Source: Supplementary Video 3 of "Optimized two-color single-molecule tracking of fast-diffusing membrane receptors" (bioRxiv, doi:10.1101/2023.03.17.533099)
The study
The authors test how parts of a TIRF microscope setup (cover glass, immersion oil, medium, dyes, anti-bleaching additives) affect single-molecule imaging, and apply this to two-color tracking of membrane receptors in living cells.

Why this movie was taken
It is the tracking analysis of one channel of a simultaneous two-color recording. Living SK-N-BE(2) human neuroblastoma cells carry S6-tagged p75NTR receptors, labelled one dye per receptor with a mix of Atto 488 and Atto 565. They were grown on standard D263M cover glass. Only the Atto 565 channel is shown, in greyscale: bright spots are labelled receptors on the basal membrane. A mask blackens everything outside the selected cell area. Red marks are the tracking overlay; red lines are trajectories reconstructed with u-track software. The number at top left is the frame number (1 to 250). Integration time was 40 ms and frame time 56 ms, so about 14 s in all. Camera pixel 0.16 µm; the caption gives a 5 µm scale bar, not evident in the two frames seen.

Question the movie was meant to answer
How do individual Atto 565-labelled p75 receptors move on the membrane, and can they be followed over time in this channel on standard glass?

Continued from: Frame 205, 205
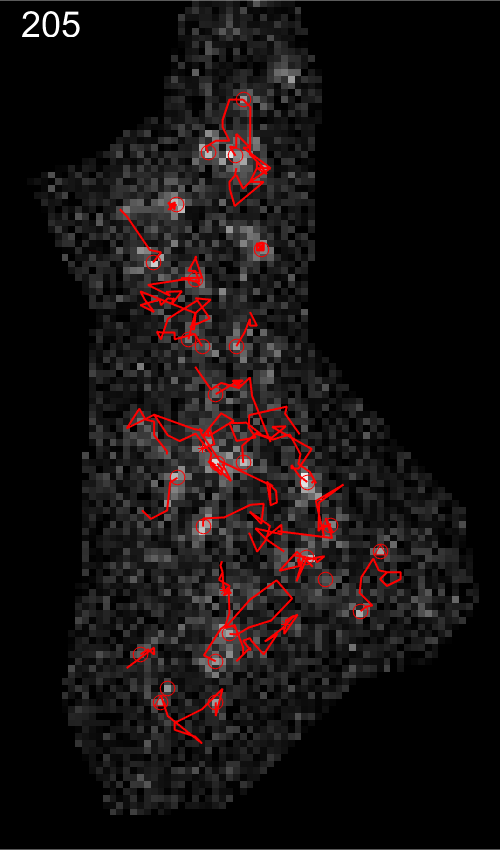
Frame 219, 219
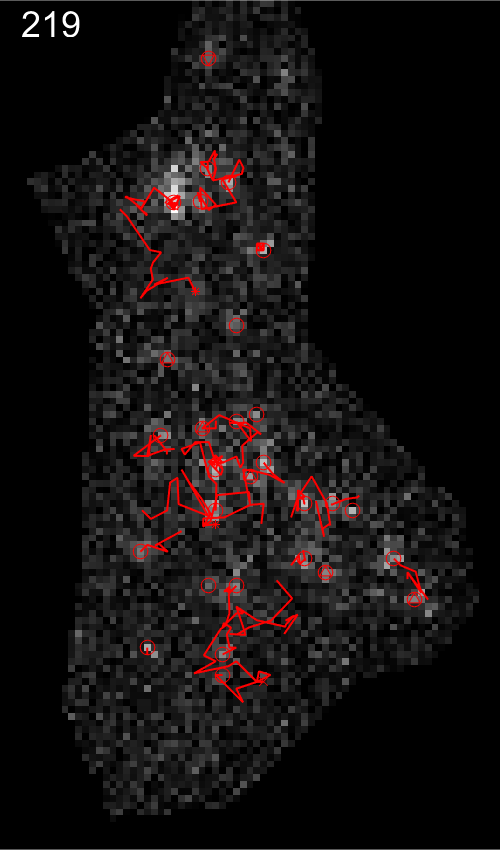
P75NTR keeps diffusing without common direction over these roughly 0.8 s, and the lower site is detected again within about 0.1 s, at the same position. A receptor stays there within about 0.2 µm for the rest of the interval, with a second finally appearing about 0.6 µm away. So quick a return to the same point supports a missed detection and a switched link over real escape and recapture.

At the base of the left lobe, a receptor remains within about 0.3 µm, strengthening the hold suggested there. Its signal finally becomes bright and stretched over about 0.7 µm, probably because a neighbour detected beside it just before now overlaps it. The upper-cell margin receptor stays fixed. Near the middle of the cell, a receptor is detected in nearly every frame within about 0.3 µm amid wandering neighbours, so that site remains occupied.

Tracks at the very bottom and just below the upper cell have ended, but detections elsewhere bring the total to about thirty, arguing against steep depletion by bleaching.

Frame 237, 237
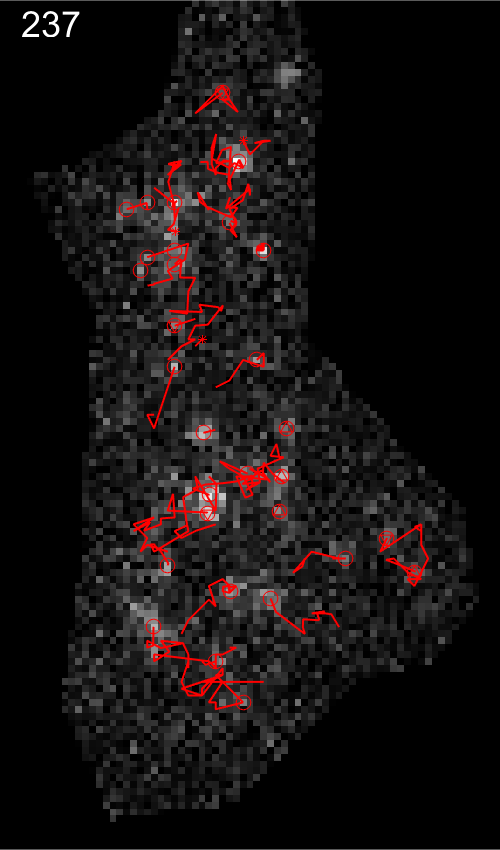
P75NTR keeps diffusing over these roughly 1 s, and one fixed site goes dark at the end. Near the middle of the cell, a receptor stays within about 0.2 µm for roughly 0.7 s and its spot brightens. It then fades over about 0.3 s until no clear spot is left, while receptors are detected about 0.5–1.3 µm below. This resembles release from a temporary trap after a neighbour overlapped it, though bleaching or blinking of the fixed dye beside newcomers would look similar.

At the base of the left lobe, a track stretches over about 1.6 µm, but the bright spot at the held position never disappears, so a link swapped with a passing neighbour is more likely than escape. Left of the right-hand bulge, the paused receptor wanders off over 1 µm, and a brief visitor also leaves.

The upper-cell margin receptor and the lower one remain fixed. At the cell's top right edge, a weak spot becomes brighter without moving, perhaps another hold. Detections stay near thirty, so bleaching still causes no clear depletion.

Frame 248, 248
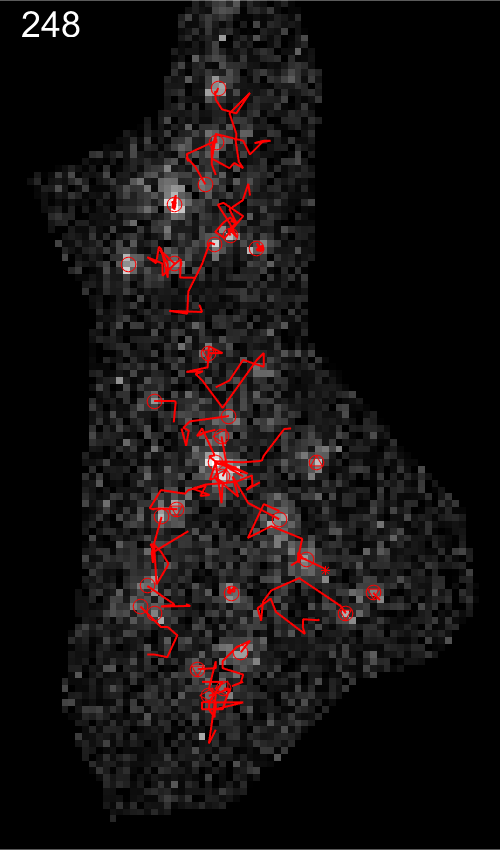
P75NTR keeps diffusing over these roughly 0.6 s, with the clearest encounter between the lower holding site and the right-hand bulge. Two receptors about half a micrometre apart merge into one brighter spot for no more than about 0.15 s, then separate again to about 0.8 µm. As before, overlap or a very short pairing fits better than a lasting dimer.

Near the middle of the cell, the fixed site lights up again about 0.2 s after going dark, at its old position. Blinking or a quick refilling of the site would both fit. A broad glow then forms around it within about 0.3 s and compacts into a bright group with several tracks meeting there. Crowded receptors or a vesicle just under the membrane could explain it, and links there are unreliable.

The lower and upper-cell margin receptors remain within about 0.2 µm. The bright receptor at the base of the left lobe is still held at the same place. The top-right spot fades, weakening the hold I proposed. Two bulge receptors are lost within about 0.1–0.2 s.

With about thirty receptors still detected near the recording's end, tracking remains possible, limited mainly by short tracks and ambiguous links.

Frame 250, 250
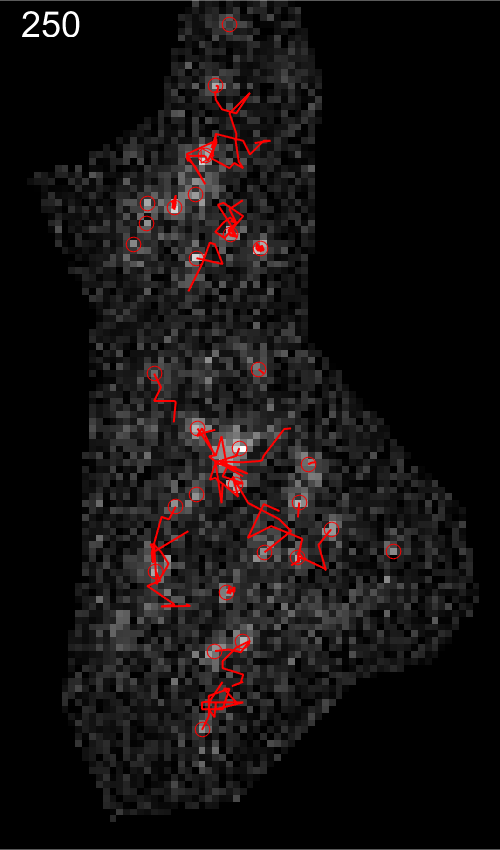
In this last 0.1 s, p75NTR receptors near the middle of the cell loosen from their bright group. Several become detectable roughly 0.5–0.8 µm from the fixed site, which itself stays bright, so crowding of mobile receptors around a fixed one now explains the earlier glow better than the vesicle I allowed for, though links through the group remain unreliable.

At the base of the left lobe, the bright signal dims while a receptor stays within about 0.1 µm, and others become detectable about 0.5–0.7 µm away. This fits a held receptor losing overlap with neighbours, but several of those detections are dim and seen only once. The lower and upper-cell margin receptors remain within about 0.2 µm, still compatible with binding or confinement, or with stuck dye at any of these sites.

Just over thirty receptors are detected, about as many as at the start. Most appear to diffuse, with a few persistent holds. Single receptors can be followed on standard glass, but mainly over short stretches; turnover of detections could still hide some bleaching.

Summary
P75NTR receptors diffuse in the basal membrane of a living neuroblastoma cell, and a minority are fixed at a few sites. Mobile receptors typically step about 0.2–0.3 µm per frame with no shared direction (clocks 1–250), as expected for diffusion at a few tenths of a µm² per second. When receptors meet, the bright overlaps usually resolve within about 0.2 s (clocks 63, 119, 248), so no lasting clusters are seen to form.

Three sites keep the same position to within about 0.1 µm for all 14 s. The right margin of the upper cell and the lower site are occupied in nearly every frame. The site near the middle of the cell brightens and dims, and goes dark for about 0.2 s at clocks 111–114 and 236–239. A fourth, at the base of the left lobe, is occupied from about clock 150 to the end. Cortical actin, partner proteins or endocytic sites could hold receptors there. However, the unmasked recording of the same field shows similar fixed spots on bare glass, so stuck dye is a real alternative.

Detections are about thirty at the start, about thirty-five through much of the movie and about thirty at the end. The cell's fluorescence above its surroundings falls by roughly 15–20%, about half of it in the first 2 s. Bleaching is therefore modest, although unblinking or receptors arriving from elsewhere could hide more.

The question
Partly answered. Most receptors move by what looks like undirected diffusion (clocks 27, 79, 134, 205), and a few stay within about 0.2–0.3 µm for seconds (upper margin and lower site, 1–250). In other work on human iPSC-derived neurons, p75NTR trajectories also fall into slow, medium and fast groups, with confined motion on average [PMC8708879]. Receptors can be followed in this channel on standard glass: just over thirty are still detected at clock 250, many with trails.

Many tracks are short, however: only roughly 60% of mobile detections can be found again in the next frame. Links are unreliable where receptors crowd, and near a fixed receptor they often jump to a passing neighbour (lower site at 79, 191 and 205; left-lobe base at 237), which imitates escape and recapture. Some long straight steps are probably errors. The movie alone gives only a rough diffusion estimate, and no proof that each spot is one receptor or comparison with other glass or with the Atto 488 channel.

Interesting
First, the margin and lower sites stay occupied for the whole recording while neighbours pass within half a micrometre. They could be stable membrane anchors or dye on the glass, since one spot lands on bare glass at about clock 110 and stays. I am confident of the immobility but not its cause. Imaging dye-treated cells without the S6 tag, and bleaching the spots to look for replacement, would separate these.

Second, the middle site switches between bright, dim and dark but always returns to the same place. It could be a trap that receptors visit, such as an endocytic site or actin compartment, or a few fixed dyes that blink beneath passing receptors. Confidence is low. Imaging labelled clathrin or actin together with the receptor, then perturbing each, would test it.

Third, receptors repeatedly gather and disperse around that site (79, 174, 248–250). This could be a membrane region with frequent encounters, or chance. Confidence is low. Comparing encounter density and duration with simulated diffusion, and using both colours to detect co-movement, would test it.

